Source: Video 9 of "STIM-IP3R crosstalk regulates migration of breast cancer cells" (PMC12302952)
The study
The authors delete the ER calcium sensors STIM1 and STIM2, singly or together, in human breast cancer cells, and test what this does to migration and to calcium release through IP3 receptors.

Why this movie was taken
It is part of a rescue experiment. MDA-MB-231 cells lacking both STIMs (dKO) were made to express EYFP-STIM1; companion movies show EYFP-STIM2 and the STIM1 D76A mutant. Cells were loaded with a calcium dye (brighter when calcium rises; the caption says Cal-520, the figure legend Cal-590), EGTA to limit calcium spread, and caged IP3, in low-calcium (70 µM) solution. A 405-nm laser pulse (1 s) at 10 s (frame 500) releases IP3. Single panel, TIRF (signal from near the coverslip), greyscale; the bar at lower left is the intensity scale (100-400). Acquired at 50 frames/s, 10 s before and 60 s after uncaging; the file may contain repeated frames. Field about 53 × 44 µm (220 nm/pixel). No printed clock.

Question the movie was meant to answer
Does calcium change in these cells after IP3 is released, and if so, when, where and in what spatial pattern?

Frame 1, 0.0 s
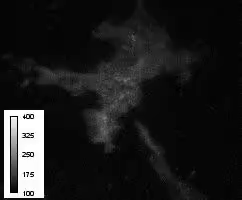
These MDA-MB-231 cells are at rest, with cytosolic calcium low and the IP3 receptors in their ER presumably mostly closed: the calcium dye sits near the bottom of its scale throughout the branched cell body, its long arms and the separate process beside it, which may belong to a neighbour. Pumps keep the ER loaded with calcium, and STIM1 senses that store from inside the ER, classically opening Orai channels in the plasma membrane when it empties. These cells have lost both STIMs and carry EYFP-STIM1 instead, so the test is whether STIM1 alone supports release through IP3 receptors.

IP3 and calcium together open these receptors. In other cells, clustered receptors recruit one another to produce brief local puffs, and EGTA helps keep puffs from merging into a wave. With only 70 µM calcium outside, entry should contribute less to any rise, though it is not excluded.

The mottled centre and the brighter lobe below it are probably not calcium release. Closer contact with the coverslip, more dye, dye trapped in organelles or some EYFP-STIM1 fluorescence could each explain them, and a single frame cannot separate these. They set the baseline against which the flash at 10 s must be judged.

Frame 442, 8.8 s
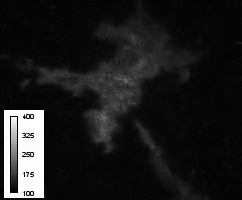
The cells stay at rest: over nearly nine seconds the calcium dye neither rises nor spreads in the cell body, the arms or the separate process, and the small changes in mottling are little larger than frame-to-frame flicker. At a steady resting level, calcium leaking from the ER and entering from outside is presumably balanced by the pumps that return it to the store or expel it. The caged IP3 cannot open the receptors until light frees it, so this quiet is expected.

The brighter lower lobe and the streak in the cell centre stay in place throughout. Puffs in other cells usually last well under a second, so this persistence strengthens the view that their resting brightness is a fixed feature of dye, EYFP-STIM1 or cell contact, not release. Sampled every 0.12 s, no spot clearly flares and fades, so spontaneous puffs are absent or rare, although shorter ones could be missed. The dye sags by a few per cent over this time, probably through slow bleaching.

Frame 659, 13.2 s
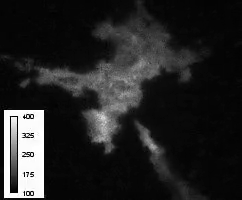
The cells are now releasing calcium from the ER: light-freed IP3 has probably opened IP3 receptors, showing that release can occur with EYFP-STIM1 as the only STIM present. The response is almost immediate. Within about 0.1 s of the flash starting, calcium flares at the central streak, and the streak flares again at 10.7-10.8, 11.8 and 13.1 s. A small uniform step at the flash could partly be optical, but the dye then keeps climbing after the light is off.

The early release is a flurry of separate local events. Flares about 1.5-3 µm wide, each gone within roughly 0.1-0.3 s, appear beside the oval at 10.3 s, at the outer end of the band of cytoplasm at 11.2, 11.8 and 12.6 s, in the lower lobe at 11.3 and 12.5 s, and near the tip of the separate process at 11.4, 12.0 and 12.5 s. Their size and brevity match puffs from clustered receptors, and their return to the same places suggests fixed clusters. The streak is one such site, its flares riding on a steady resting brightness.

Beneath the flares the whole cell rises with no travelling front, reaching about twice its resting level everywhere by 13.2 s. Many scattered openings could sum to this despite EGTA, though some entry remains possible.

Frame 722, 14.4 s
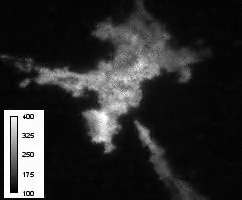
The main cell keeps releasing calcium faster than pumps and buffers can clear it: the dye climbs through the body, lower lobe and left arm until 14.4 s, three seconds after the flash should have ended. Freed IP3 probably persists and keeps reopening receptors, with released calcium helping to activate others. The rise has no travelling front, and the dimmer upper part gains in the same proportion, every part of the cell standing near three times its resting level. That fits many scattered openings summing together, with local dye or coverslip contact setting how bright each part looks. Puffs still ride on the rise, as at the outer end of the band near 13.95 s.

The separate process flares in repeated short bursts. Its middle lights at 13.2 s; by 13.35 s the brightest zone lies about 3 µm nearer the tip, with a second spot farther back; the near part flares again at 13.6 s, largely fades by 13.9 s while the body still rises, and brightens once more at 14.2 s. Neighbouring clusters opening in turn could produce this. Local puffs need not coincide even inside one cell, so this timing alone does not show that the process is a separate cell.

The central streak brightens again from 14.2 s, which could be its puff site reopening or extra dye there amplifying the general rise. How much of the sustained signal is entry remains unresolved.

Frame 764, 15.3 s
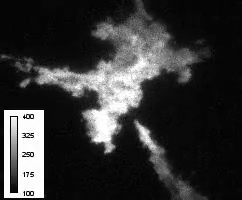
Release is accelerating across the main cell: the calcium dye climbs without a pause through the body, lower lobe and left arm, going from about three to four times its resting level in under a second, roughly half as fast again as in the second before. This smooth steepening suggests feedback, with calcium from open IP3 receptors probably recruiting more receptors while buffers, including EGTA, become locally loaded. Entry could add to it, but this movie cannot separate the two.

The regions rise nearly together, with no travelling front, and those already brightest gain most. The upper part gains less in absolute terms but the same amount relative to its resting level. That is expected if a shared rise is scaled by local dye or coverslip contact, so the lobe need not be the main source; much of it now reaches the top of the display, hiding further increases. The oval beside the central streak stays dimmer, perhaps where nucleus or raised membrane leaves less cytoplasm near the coverslip.

The separate process also climbs, and still puffs: its near part flares at about 14.8 s and again near 15.3 s on top of its rising background. Both areas are thus in the same phase, which fits their sharing one pulse of IP3 and says little about whether they are one cell.

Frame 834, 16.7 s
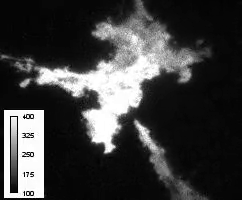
The main cell keeps adding calcium to its cytosol faster than it can clear it, but the puffs that punctuated the early rise are dying out. Most of the centre and lower lobe reach the top of the display, with the left arm following; in the upper part and the oval, which stay on scale, the dye climbs smoothly and its brief local fluctuations shrink almost to the resting level. Saturation hides the centre, but it cannot explain the quiet where the display is still in range.

In HEK cells, IP3-evoked puffs likewise end before the global peak, as the ER partly empties, while a diffuse mode of release carries the signal on (PMC7253181). A similar switch probably occurs here, with receptors held active by IP3 freed more than five seconds ago; entry could also contribute.

The upper part and the oval gain less in absolute terms, yet both now stand five to six times above rest, having risen from about four times at 15.3 s. This argues against fewer active receptors there and for less dye or thinner cytoplasm near the coverslip.

The separate process dips near its tip after its 15.3 s flare and regains that level by about 16.4 s, while its far part keeps climbing. The dip is therefore a puff ending on a rising background, not a balance between release and clearance.

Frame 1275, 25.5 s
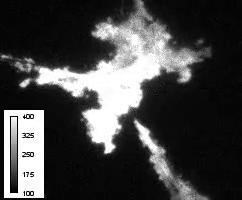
The main cell moves from a rising phase to a plateau: calcium climbs until about 20-22 s, then release and any entry are roughly balanced by pumps and buffers. The unsaturated upper part shows this best, with its dye gaining quickly to 19.6 s, peaking at 21-23 s and then easing slightly. Its rise is smooth, with no local flares, so whatever fills the cytosol in these last seconds of the climb is spread out and not punctuated by puffs. A partly drained ER, IP3 breakdown or inhibition of IP3 receptors by high calcium could each end the climb. The body is off the top of the display, so its own peak is hidden, and dye saturation could also flatten the signal.

The upper part brightens with the body and its bright streak persists, so it is responding too; its dimness probably reflects less cytoplasm or dye near the coverslip more than absent release, and the case for a second cell weakens.

The separate process keeps rising until about 21 s along its whole visible length, its far part stepping up sharply between 18.2 and 19.0 s, then roughly holds. That step, absent from the body's smooth curve, suggests the process has its own release or delivery of calcium and fits a separate compartment or cell.

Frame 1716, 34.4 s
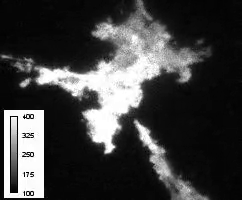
The main cell has passed from plateau into slow recovery: pumps now remove calcium from the cytosol slightly faster than release and any entry supply it. The dye fades gradually in the upper part, by about a sixth over these nine seconds, and the saturated body begins to drop back into the display range, with grey mottling at the oval's border and the cell centre from about 30 s.

The body's decline is shared, with no receding front and no local flares, which suggests a cell-wide loss of drive. Falling IP3, a partly drained ER or receptor inhibition could each cause it. Recovery is much slower than the rise, and calcium stays far above rest, so some receptors probably remain open; calcium unloading from EGTA and other buffers could also prolong it. Photobleaching may add to the fading: the resting dye had already lost a few per cent in the ten seconds before the flash.

The separate process behaves differently. Its far part brightens by roughly a tenth between 25 and 27 s and holds until about 30 s, while the body is already falling, and only then fades. A slow extra rise in one place while the other recovers strengthens the case for a separate compartment or neighbouring cell.

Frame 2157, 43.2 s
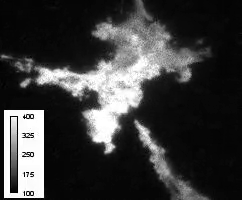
The cells continue their slow recovery, with calcium removal still only slightly outpacing release and any entry. The dye fades by about an eighth in the upper part. The separate process loses nearly a fifth, mostly between 36 and 41 s, so having held on longer it now recovers somewhat faster than the body. More of the main body drops back into the display range, first around the cell centre and left arm, then more widely by 40-43 s. Pumps in the ER and plasma membrane probably do this work, while calcium coming off EGTA and lingering IP3 slow it.

The lower lobe keeps a saturated core longest. It was also among the first regions to reach the top of the display, so the order fits a shared fall scaled by local dye or coverslip contact, without needing slower clearance there. Small dim patches in the centre and left arm stay in place as their surroundings fade, so they are probably dye-poor structures such as organelles, not spots of faster pumping.

No new flare stands out, and the regions on scale fluctuate no more than they did at rest, so puffs remain absent or too small to see. Calcium stays well above rest over 30 s after the flash.

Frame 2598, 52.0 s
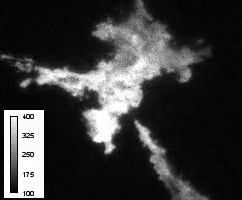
The cells are still in slow recovery, with calcium removal barely outpacing release and any entry. Over nearly nine seconds the calcium dye dims only slightly in the central body and left arm, while the core of the lower lobe stays off the top of the display. No puff or moving front appears. The separate process again keeps its own time: it holds nearly level from about 43 to 50 s, with its far part regaining some 6% between 46 and 48 s while the body keeps falling, then fades. A small, slow release there could do this, although a slight change in coverslip contact could too.

So shallow a fall more than 40 s after the flash suggests that something still supplies the cytosol, probably IP3 receptors held open by remaining IP3, helped by calcium coming off EGTA. If the ER is partly drained, EYFP-STIM1 could also have opened Orai channels, and 70 µM outside still allows some inward flow, but this movie cannot test that. A nearly saturated dye would also under-report the true fall.

The band beside the oval stays brighter than its surroundings, but relative to its resting level it stands no higher than they do. Extra dye or closer coverslip contact explains this without continued release at that earlier flare site.

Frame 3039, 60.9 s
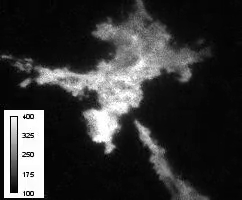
The cells remain in slow recovery, with calcium removal still only slightly ahead of release and any entry. The calcium dye dims by roughly a tenth through the central body, left arm and upper part, and slightly more in the separate process. The lower lobe, whose saturated core has been shrinking slowly since the plateau, now visibly turns grey from its margin inward. Because the last region to come back on scale follows the same course as the rest, this supports one shared fall scaled by local dye or coverslip contact, with no need for prolonged release in the lobe.

The band beside the oval fades with its surroundings, as expected if its brightness is fixed by dye or contact. No new flare or front appears.

Pumps probably drive most of the decline as IP3 falls. If the few per cent that the resting dye lost in the ten seconds before the flash was bleaching, and if bleaching has kept that pace, it accounts for only about a third of the present fading, so part of the fall is probably a real loss of cytosolic calcium. Even so, calcium stays far above rest 50 s after the flash.

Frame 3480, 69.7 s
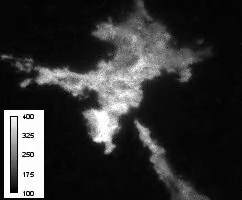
The cells end the recording still in slow recovery, with calcium removal only slightly ahead of release and any entry. The calcium dye dims a little further through the central body, left arm, upper part and separate process, and the lower lobe's saturated core narrows as its margins turn grey. The fall stays gradual, with no new flare or receding front. Pumps working against fading IP3 receptor activity and calcium coming off EGTA could explain this pace, with some bleaching added. Nearly 60 s after the flash the upper part still keeps almost half of its peak rise, so calcium has probably not returned to baseline.

Over the whole movie, IP3 release was followed within about 0.1 s by a local flare and then by a flurry of puffs, which faded out by about 16-17 s while a cell-wide rise carried on to a peak 11-13 s after the flash and then decayed slowly. Cells with EYFP-STIM1 as their only STIM can therefore respond strongly. In the companion dKO recording the same flash evokes local puffs but no large cell-wide rise, so puffs do not need STIM1, and STIM1 may promote their growth into a global signal. The wild-type example also lacks a large rise, so one cell of each cannot show a restored normal response.

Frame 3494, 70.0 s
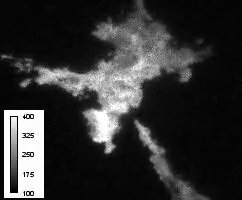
The cells do not visibly change over these last 0.3 s: the calcium dye holds its level in the central body, left arm, upper part and separate process, and the shifts in mottling are no larger than frame-to-frame flicker. Recovery is so slow that removal and supply look balanced over such a short interval. That is expected if pumps are working against calcium still coming off EGTA and from any IP3 receptors that remain open.

These closely spaced frames also show no distinct flare, although brief local release was visible soon after the flash. With IP3 probably lower, the ER perhaps partly drained and some receptors possibly inhibited, puffs may have become rare. However, 0.3 s is too short to show that they have stopped, and the high dye signal would hide small ones, especially in the lower lobe's saturated core.

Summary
IP3 receptors in the ER open when IP3 and calcium bind them; released calcium can recruit more receptors, while pumps and buffers oppose the rise. In these cells EYFP-STIM1 is the only STIM. Cytosolic calcium stayed low and free of clear puffs for the first 10 s. Release began almost with the flash: a flare at the central streak at 10.1 s, then a flurry of puffs 1.5-3 µm wide, returning to the streak, the outer end of the band, the lower lobe and the separate process. Beneath them the whole cell rose smoothly and ever faster, to about twice its resting level at 13.2 s, three times at 14.4 s and four times at 15.3 s. The puffs died out by about 16-17 s while calcium kept climbing; most of the centre and lobe left the display range by 16.7 s. The unsaturated upper part peaked at 21-23 s. Removal then slightly outpaced supply, and by 70 s the main body had fallen back only to about its 15 s level. IP3-driven release with feedback probably explains the rise; lingering IP3, calcium coming off EGTA and some entry could prolong the decay.

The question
Yes, calcium changes, and the movie answers this clearly for these cells. Frames from 0 to 9.9 s show no rise and no clear puff; those from 10.1 to 13.2 s show repeated local flares at scattered sites on a growing diffuse rise. Frames at 14.4, 16.7 and 25.5 s show a cell-wide increase without a travelling front, in similar proportion across the main cell where the display is unsaturated, and 52-70 s a slow, incomplete recovery. Display saturation hides later events in the centre and lobe, but the parts still on scale show puffs ending before the peak. In the companion movies, a dKO cell without EYFP-STIM1 puffs after the same flash but stays within about 7% of rest, so the flash alone does not make the large rise. A wild-type cell also shows no large rise, while EYFP-STIM2 and D76A cells do. Whether STIM1 restored a normal response, or its overexpression or a different IP3 dose enlarged it, needs many matched cells.

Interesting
1. Puffs ended by about 16-17 s, yet calcium climbed for several more seconds. In HEK cells puffs also stop before the global peak, through partial ER depletion, and a diffuse mode of release sustains the signal (PMC7253181). The timing here is fairly clear, the cause uncertain. Measuring ER calcium together with puffs, in unsaturated recordings without outside calcium, would test it.

2. Calcium stayed high nearly 60 s after the flash. Open receptors, slow pumping or store-operated entry could sustain it, and bleaching could account for roughly a third of the decay. The persistence is clear, its source is not. Blocking IP3 receptors or Orai after the peak, removing outside calcium and measuring ER calcium would separate these.

3. The separate process followed its own slow course: its far part stepped up at 18-19 s, rose again at 25-27 s while the body was already falling, and paused in its decline at 43-50 s. It may be part of another cell. Confidence is moderate for the different course and low for its cause. Its early flares also shifted about 3 µm in 0.12 s, perhaps neighbouring receptor clusters opening in turn. A membrane marker, tagged IP3 receptors and local uncaging would test both.

